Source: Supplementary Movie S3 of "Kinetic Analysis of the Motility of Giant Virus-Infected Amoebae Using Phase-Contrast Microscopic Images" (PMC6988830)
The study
The authors wrote a program, PKA3, that detects and tracks unlabelled Acanthamoeba castellanii in phase-contrast time-lapse images, and applied it to uninfected amoebae and amoebae infected with giant viruses (family Marseilleviridae).

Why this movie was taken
It shows the program's output for amoebae infected with kyotovirus (M.O.I. 1) in PYG medium in a 96-well plate. Single panel, phase contrast, 4x objective, no fluorescence. Red outlines mark detected particles (a single amoeba, a cluster or debris); blue lines are particle tracks; small numbers are multiplicity, the program's putative count of cells in a particle. The first frame has no overlay. Images were taken every 45 s for 36 h after infection; the file has about 481 distinct frames, so if it spans the whole recording they are about 4.5 min apart (inferred). No clock or scale bar is visible in the two frames seen.

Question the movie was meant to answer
What happens to the appearance and movement of the amoebae during kyotovirus infection, if anything?

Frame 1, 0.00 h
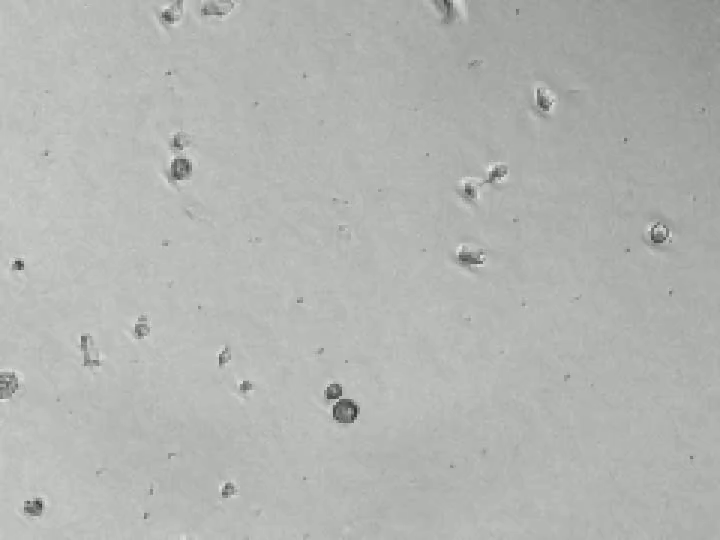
Acanthamoeba castellanii trophozoites are single-celled predators that crawl by polymerising actin into a broad leading edge and spiky acanthopodia, while myosin contraction pulls up the rear. The same actin machinery drives phagocytosis, and in other work this uptake of particles and vesicles is how Marseilleviridae enter. Their particles, roughly 250 nm across, release a genome that sets up a factory in the cytoplasm, with DNA foci by about 2 h in relatives given at high dose (PMC5413956). Kyotovirus later makes cells rounder and slower and stops them multiplying (PMC8552732). Neither virions nor factories can be resolved here, so infection must be read from cell shape, adhesion and movement. At a multiplicity of 1, random uptake should infect about 63% of cells at first, leaving the rest to later rounds.

The amoebae start as a sparse, mixed population of about twenty cells, mostly single or in pairs. Several are elongated or irregular, as expected of attached, spread trophozoites. Others are round, including two touching cells of unequal size, and may be loosely attached, newly settled or preparing to divide; one frame cannot separate these. A thin strand links another pair, perhaps a late division bridge or simply contact between protrusions. This early rounding probably isn't viral, since little time has passed for replication. Motility cannot yet be judged.

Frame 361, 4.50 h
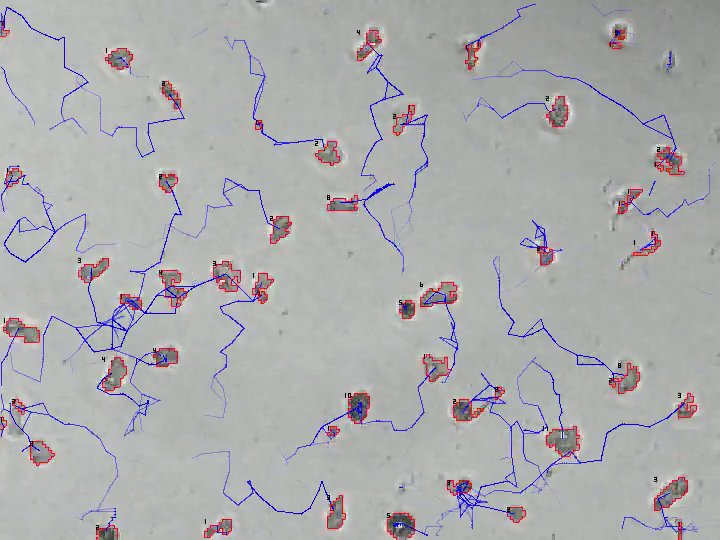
The amoebae are crawling vigorously, so virus that has entered has not yet disabled the population's actin-driven motility or adhesion. Most cells are now irregular or elongated. Their tracks run many cell lengths, with persistent stretches broken by sharp turns, as expected when one pseudopod dominates for a while before another takes over. Tangled tracks where cells meet probably mix real turning with the program swapping or merging identities.

Detected particles rise gradually to about forty, roughly double the starting number and mostly by 3 h. Division alone would probably be too slow for this, so suspended cells settling and attaching, plus migration into the field, likely contribute. That fits the early round cells being partly unsettled rather than virally damaged. A few dark, round cells still barely move, and their state is unclear.

No widespread rounding or lysis is visible. Marseilleviridae factories can form within hours in other work, so infection may be advancing silently. Multiplicity labels of 8 or 10 on compact particles are not reliable cell counts.

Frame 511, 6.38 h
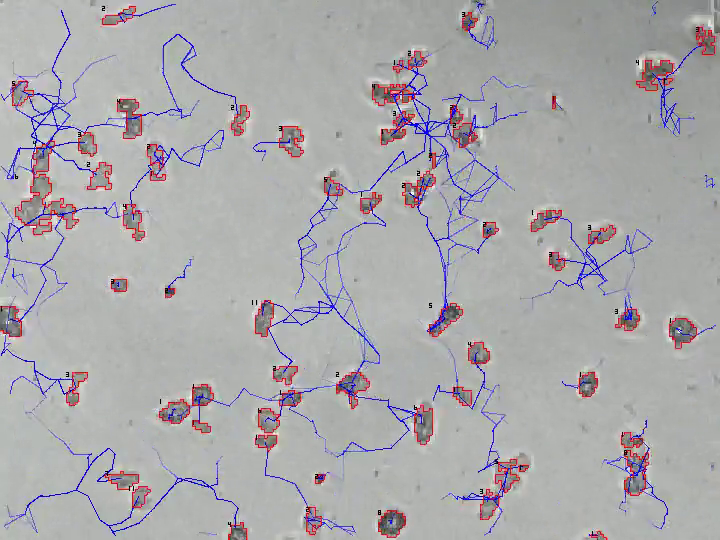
The amoebae still adhere, extend protrusions and crawl, so about two more hours with virus have not measurably weakened the population's actomyosin machinery. Most tracks remain long and turning, and lobed or elongated cells still predominate. If factories are forming, they must coexist with normal crawling, or affect too few cells to show.

The amoebae meet often but do not bind stably. Groups form near one another, then disperse and re-form elsewhere, and the present gatherings look like similar passing encounters. Some giant viruses make infected amoebae adhere to each other in other work; nothing comparable is visible here.

Detected particles reach about sixty, but intermediate counts fluctuate, so migration, division and split outlines cannot be separated.

One dark, round cell near the lower edge has stayed put throughout, while its neighbours roamed. It is probably encysted, dying or otherwise inactive, and its early immobility argues against a late viral effect. A few other compact cells with short tracks are too few to indicate the start of general rounding.

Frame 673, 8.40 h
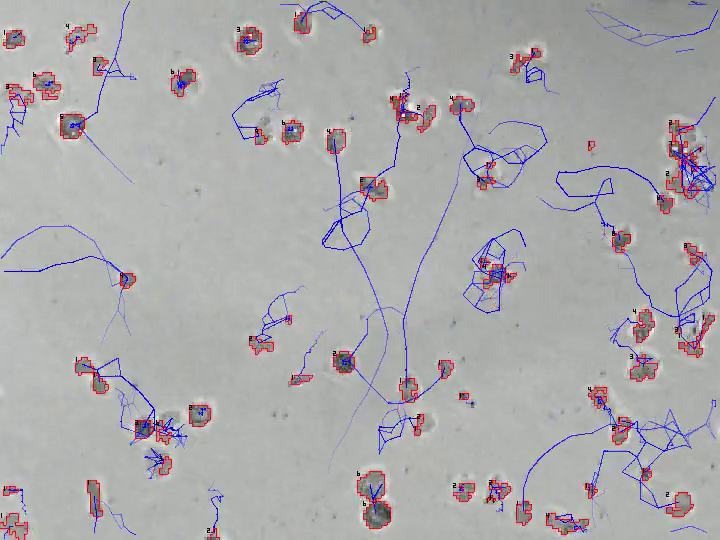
The amoebae pass through a population-wide slowdown and then start moving again in a different manner. From about 6.7 to 7.5 h most cells draw in their protrusions, round up and hold their places, and track length per cell falls to little more than a third of its 5 h value. Cortical contraction probably wins over protrusion for a time. Uninfected amoebae filmed by the same group show no such dip, whereas hokutovirus-infected ones slow from about 6 h. An early effect of infection is therefore a better candidate than division or encystment, though one well of each cannot rule out a local disturbance.

Long, often smoothly looping tracks return in several cells by about 8 h, so the arrest is reversible. Because the tracks loop in different directions while the background specks stay still, neither fluid drift nor stage movement explains them, though swapped identities may join some paths.

A round cell just below the centre has stayed almost fixed since about 6.7 h, as has another in the lower left, so some cells hold the arrested state longer than others. Detected particles fluctuate around fifty without sustained growth. Contacts still dissolve, and there is no widespread lysis.

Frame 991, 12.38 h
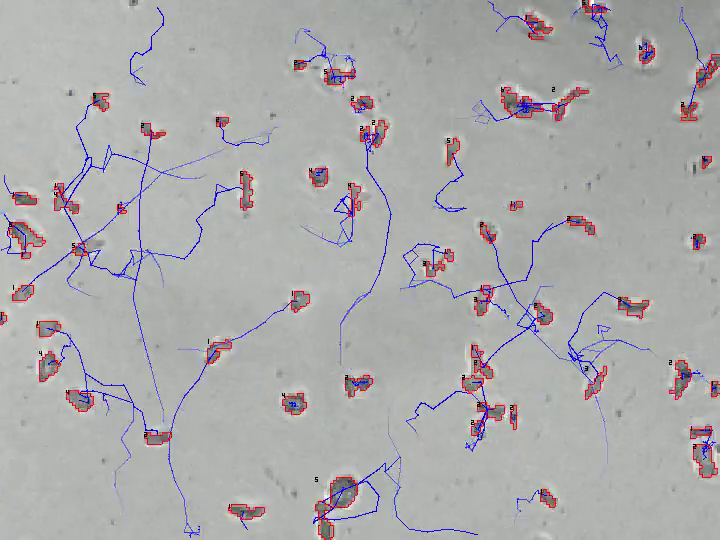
The amoebae rebound into fast, unusually straight crawling, then lose part of it. From 9.1 to about 10 h many fairly compact cells leave smooth arcs and lines, some spanning half the field; track length per cell returns to its 3 to 5 h level, and long straight segments take up nearly twice their earlier share of the tracks. One stable front probably replaces the competing pseudopods that gave jagged paths before. Other work reports a transient rise in moving distance in kyotovirus-infected amoebae, with long paths at 9.5 h (PMC8552732), so this may be a phase of infection rather than simple recovery.

From about 10.5 h the paths become more jagged again, and by 12.4 h tracks are about a third shorter, although most amoebae are lobed or elongated and still crawl many cell lengths.

The round cells I singled out just below the centre and in the lower left no longer hold those sites, so their arrest was not terminal. One large, dark, rounded cell near the lower edge does persist, creeping only a cell diameter or two in four hours. It could be a damaged or pre-cyst cell, or a large multinucleate one. Detected particles stay near fifty, gathering remains transient and no wave of lysis is visible.

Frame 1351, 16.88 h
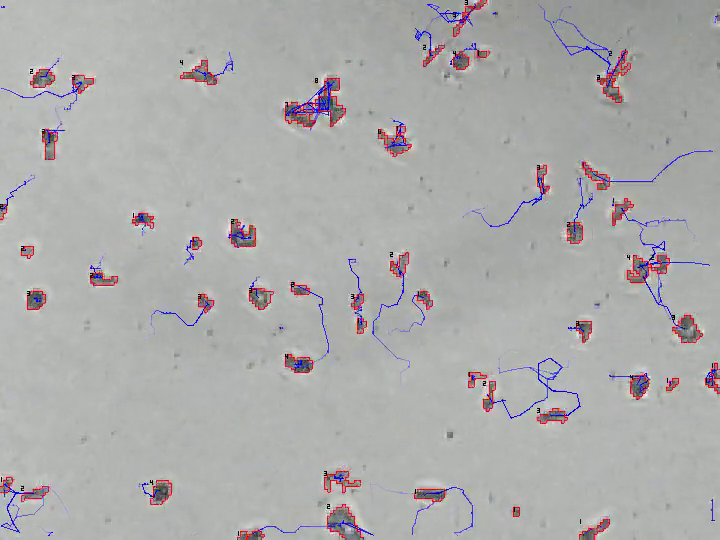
The amoebae steadily lose reach over this interval: at 12.4 to 13.1 h many cross large parts of the field, but from about 15.4 h most paths are short or knotted, and track length per cell falls by about 40% by 16.9 h. Cortical contraction and actin protrusion probably still operate while sustained polarity weakens, because most cells remain lobed or elongated and a few still make long loops. Adhesion therefore seems largely retained, without general rounding.

More compact cells now coexist with movers. One round cell at the left side has held almost the same place since about 15.4 h. Viral takeover of host resources is the likelier cause, since uninfected amoebae in the same medium keep crawling at full reach at this age while growing denser; ageing medium alone would not explain the loss. Other work finds few kyotovirus-exposed cells with normal size, shape and movement by 18 h, even at low dose (PMC8552732). Infected cells still cannot be picked out by eye, and virus-triggered pre-encystment could look similar.

Detected particles remain near fifty, so slowing is not accompanied by evident mass lysis. Clusters still come and go rather than growing into lasting aggregates.

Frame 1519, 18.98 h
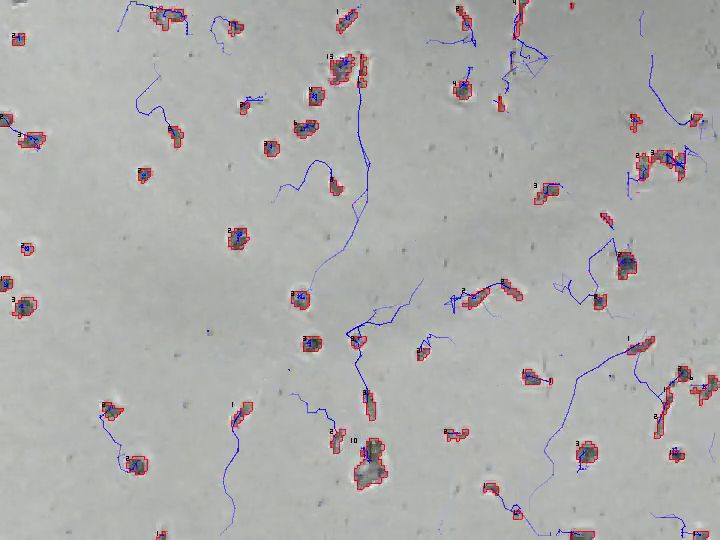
The amoebae divide more clearly into movers and near-stationary cells while the population goes on slowing. Long, curved paths still appear from 17.2 to 19.0 h, often behind slender or lobed cells, so these cells hold a polarised front and contract their rear. They are exceptions: track length per cell slips from about 135 to 110 pixels, continuing the loss of reach rather than reversing it.

Meanwhile, the round cell at the left side has barely shifted, and a compact cell left of centre stays within a cell diameter or two. Infection at different stages is a plausible source of this split, since uninfected amoebae keep crawling throughout; pre-encystment of some cells could add to it.

The upper-centre gathering lasts about two hours, longer than earlier contacts, yet its members keep rearranging and end as a loose row of separate cells close to one another. Adhesion between cells is thus still weak or reversible. A very large body near the lower edge creeps inward as smaller cells touch it; it is possibly multinucleate or a tight cluster. Particle numbers stay near fifty, with no visible wave of lysis.

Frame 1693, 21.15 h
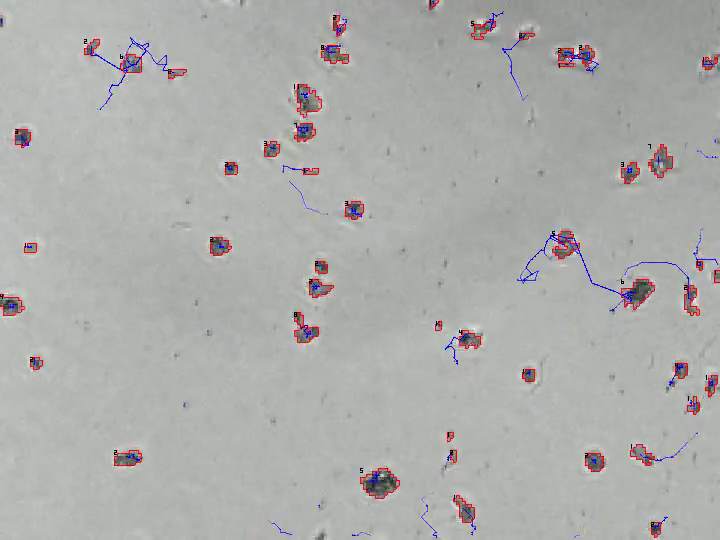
More of the amoebae stop crawling during this interval, so the balance shifts further toward stationary cells. Long paths persist to about 20.4 h, but by 21.2 h only a few remain, and cell outlines become rounder on average. The cell right of centre draws in its extension, rounds by about 19.7 h and stays put. Compact cells in the centre and upper centre also hold nearly the same sites for two hours, and the round cell at the left side still has not moved. Several members of the upper-centre group remain parked near one another.

Spacing within that group suggests shared arrest more than firm adhesion. Protrusion is probably losing out to cortical contraction. Viral takeover at this stage is plausible: rounding and lost motility are the usual late effects of kyotovirus in other work (PMC8552732), and uninfected amoebae in the same medium still crawl at this age, so ageing medium fits less well. Pre-encystment triggered by infection cannot be excluded.

The very large body near the lower edge repeatedly becomes lobed and compact again, so it is not inert; cells joining or leaving, or a multinucleate cell, could explain this. Particle numbers fall slightly at most, with no clear lysis.

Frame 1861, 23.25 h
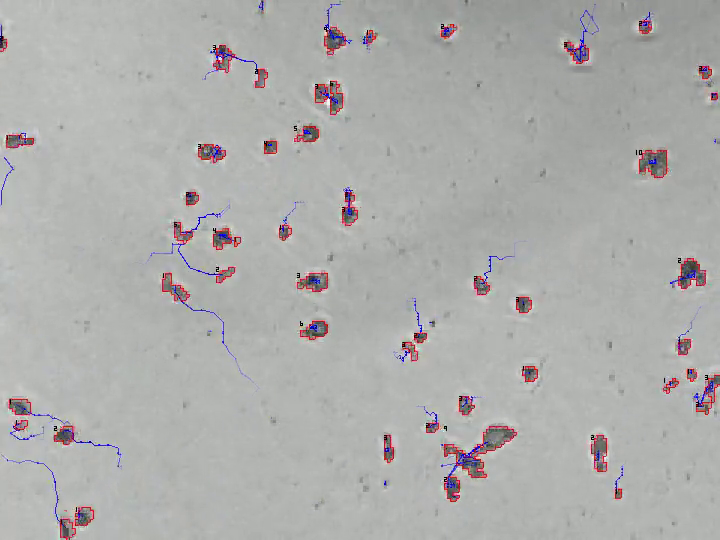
Some amoebae stay arrested while others keep crawling, so the shift toward stationary cells that I described does not progress to general paralysis. Long, smooth paths run behind several cells in the left half at 23.25 h. The round cell in the lower right holds its site, then elongates after about 22.6 h, showing that its rounding was reversible.

The round cell right of centre has not moved, and another stops above it by about 22.5 h. Much of the upper-centre group remains parked but spaced apart, so loss of polarity probably holds these cells more than adhesion does. Two neighbours farther right share one compact outline from about 22.2 h, a longer contact than most.

The very large body near the lower edge crawls about three body lengths, alternately rounding and stretching into a smooth, tapered form. This favours one large, possibly multinucleate cell with neighbours touching it. With no obvious lysis, uneven infection and pre-encystment both remain plausible.

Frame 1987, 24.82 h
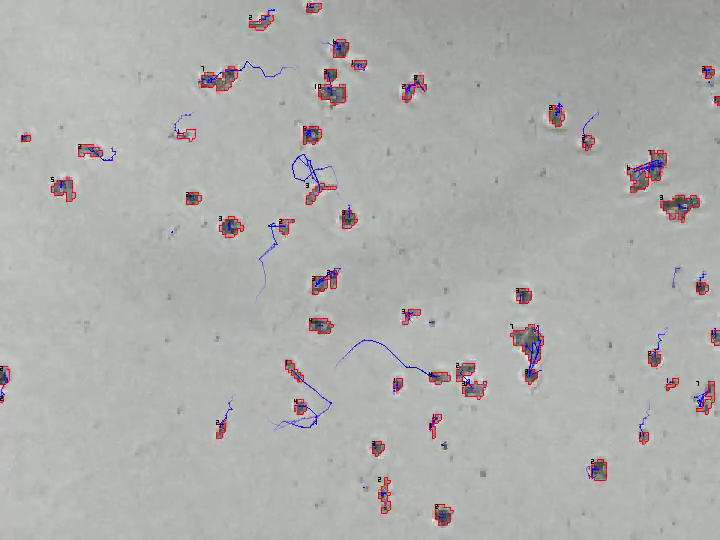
The amoebae keep their split between arrested and crawling cells, and the very large body shows that strong motility persists a day after infection. It spends about an hour compact and lobed among smaller cells, then by 24.6 h stretches out and pulls away, leaving at least two of them behind. It then shortens beside the parked round cell right of centre. This strengthens my reading of one large, possibly multinucleate amoeba touched by neighbours, one that still polarises its actin and breaks contacts; an identity swap in the tracking cannot be fully excluded.

The two round cells right of centre hardly shift, even when it arrives, and several compact cells in the centre and upper centre hold their sites too. The lower-right cell stays elongated to about 24.3 h, then compacts again. Along the right side, large cells gather into touching groups that keep rearranging, so lasting adhesion is not shown. Long curved paths continue elsewhere and particle numbers stay near fifty, without visible lysis. Uneven infection and pre-encystment remain indistinguishable.

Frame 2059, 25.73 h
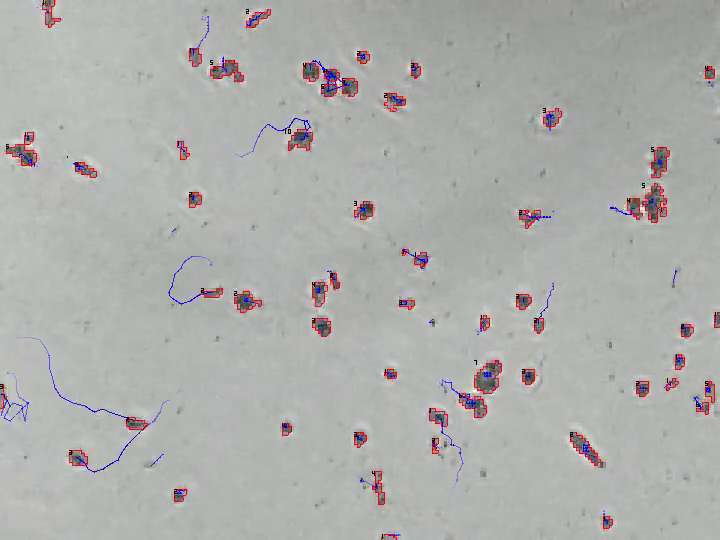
The amoebae still divide into movers and parked cells, but elongation and crawling now come apart. The compact lower-right cell stretches to roughly three times its length by 24.97 h, bends, then straightens, staying elongated to 25.73 h while its centre shifts less than its own length. Opposed protrusions probably pull against each other without one front winning; early division is possible, though no split appears. Slender cells at lower left, by contrast, cover many cell lengths within minutes, so a dominant front and rear contraction still work there.

The very large body draws away from the parked round cell, moves about one body length, and sheds a small neighbour around 25.4 h, again favouring weak, reversible contacts. Both round cells right of centre stay parked. In the right-hand group, cells spread apart and one crawls off, while others regroup. A looping mover reaches a parked upper-centre cell without displacing it.

Particle numbers stay near fifty, with no visible lysis. Uneven infection and pre-encystment both remain possible.

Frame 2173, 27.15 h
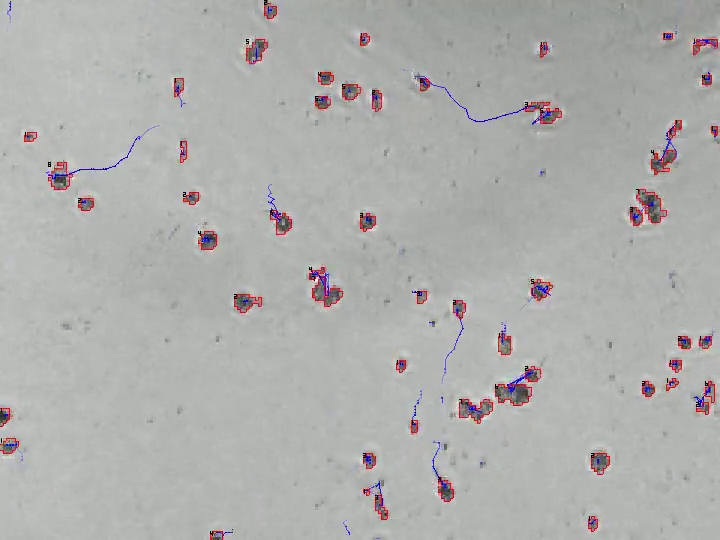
The amoebae keep shifting between extension, rounding and crawling, showing that arrested posture is still reversible in some cells. The stretched lower-right amoeba bends and thins in the middle after 25.73 h, briefly becoming two lobes joined by a narrow neck at 25.9 h. The lobes then come back together and by 26.25 h it is one round body that barely moves. No daughters separate, so this could be a division that failed, or opposed protrusions pulling apart until cortical contraction drew them in. In other work, giant-virus-infected amoebae with bridges often do not divide normally, although such bridges are commoner with other viruses than with kyotovirus (PMC8552732).

The very large body shifts about one body length, mostly between 26.2 and 26.44 h, then parks beside the lower round cell right of centre. Smaller neighbours form changing chains around it, so contact still doesn't amount to stable aggregation. Near the centre, a compact cell moves up against another by about 26.7 h; another that paused near 26 h crawls off along a jagged path.

The lower-left movers leave early and that area stays sparse, more consistent with emigration than lysis. Particle numbers remain near fifty. Uneven infection could explain this mosaic, as could pre-encystment.

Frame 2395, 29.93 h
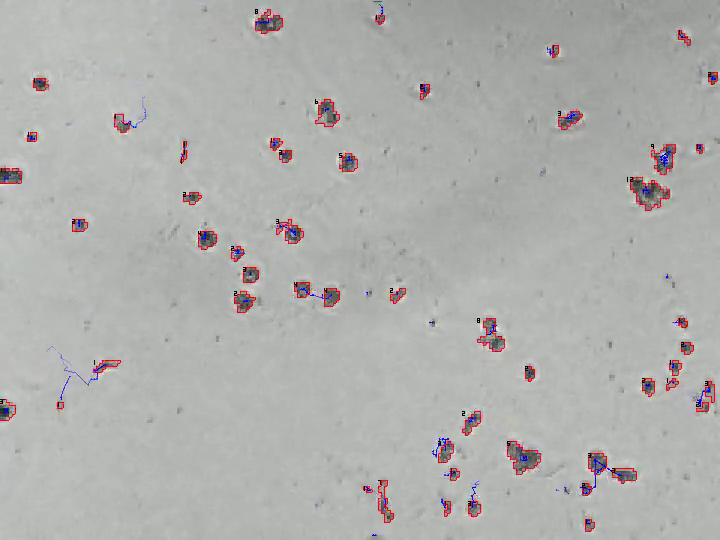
The amoebae become more stationary and fewer cross the field: several long paths appear at 27.6 to 28.5 h, but by 29.93 h most are short or knotted, except behind a slender cell and a small neighbour at lower left. Track length per cell falls by about a third over the interval. Actin protrusion probably persists while stable front-rear polarity weakens, continuing the long decline rather than starting a new one.

The gathering at the upper right is now the longest-lived contact yet. Around 27.6 to 28.1 h cells crawl out of it and toward it, after which a compact cluster holds the same site to 29.93 h. This softens my view that contacts never last, but shared arrest is the simpler reading: kyotovirus does not bunch amoebae in other work (PMC6543897), and this cluster stays small beside the large clumps in the companion hokutovirus movie. Elsewhere contacts still open: a central pair touching since about 28 h separates by 29.93 h, and the very large body creeps away from the parked round cell. Left of centre, two cells stop beside residents without merging.

The lower-right cell stays round and fixed. Particle numbers remain near fifty, with no visible lysis.

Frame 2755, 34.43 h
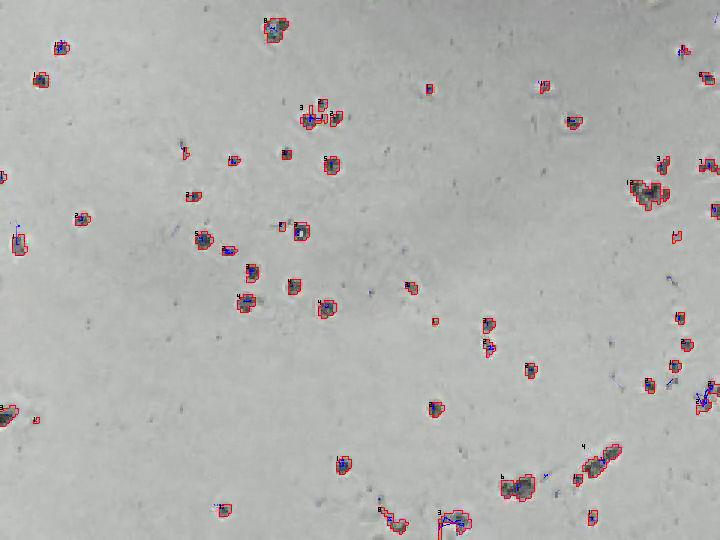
The amoebae remain mostly arrested, and the slowing deepens over 4.5 h, with tracks now less than a tenth as long per cell as at 4 h. Most upper-centre and central cells hold nearly the same sites. Only a few intermittent movers leave long paths, and by 34.43 h nearly all tracks are short. Protrusion persists without stable polarity: the very large body changes lobes but shifts about one body length. The lower-right cell keeps roughly its site but not its isolation, as a neighbour joins it by 30.3 h, shifts around it, and with a small cell makes a short chain.

The compact upper-right cluster keeps almost the same site, making it a contact of over six hours. Its upper neighbours spread away around 30.7 to 31.4 h, so adhesion is local, or its members are simply arrested together. Elsewhere, an amoeba leaves the upper round cell right of centre by 30.67 h, meets others, then separates; one comes back beneath that round cell by 33.67 h.

Particle numbers hold steady, with no lytic wave. Uninfected amoebae in the same medium are by now crowded yet still crawling, so late viral takeover explains intact, stationary cells better than starvation does; virus-triggered pre-encystment remains possible.

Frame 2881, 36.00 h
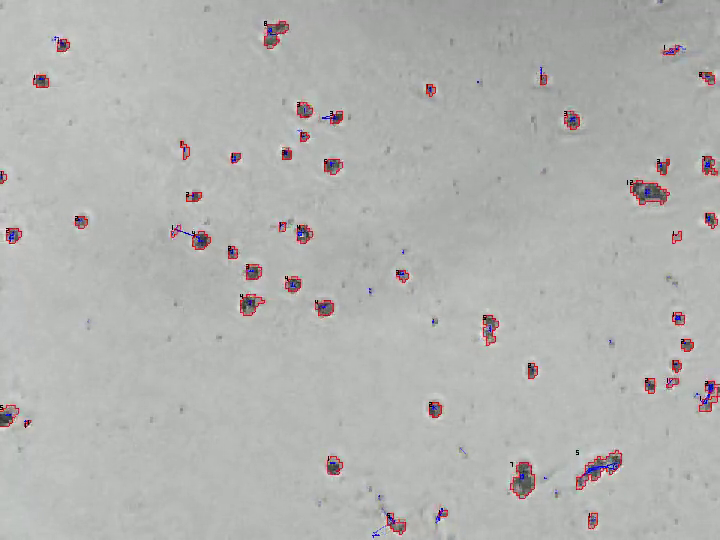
The amoebae end the recording mostly arrested but intact, extending the late loss of sustained crawling to 36 h. Most central and upper-centre cells hold their sites, as do the round cells right of centre, while shape changes show that the cortex is still active. The small cell beneath the upper of these steps away by 34.95 h, then crawls back and shares its outline by 35.74 h. The smaller lobe of the very large body swings a quarter turn around the larger by 35.48 h, so it may be an attached neighbour rather than part of one multinucleate cell.

Contacts now last longer: the upper-right cluster merely tightens, while the chain near the lower right opens at 34.95 h and closes again. Arrest of neighbours explains this most simply, since kyotovirus is not known to bunch its hosts (PMC6543897).

Particle numbers stay level and no lytic wave appears. The culture has stopped gaining cells as well as moving, whereas uninfected amoebae at the same age fill the field and still crawl. This matches the rounding, slowing and halted division reported for kyotovirus (PMC8552732). Infected cells are unmarked, so uneven infection, or encystment set off by infection, remains possible.

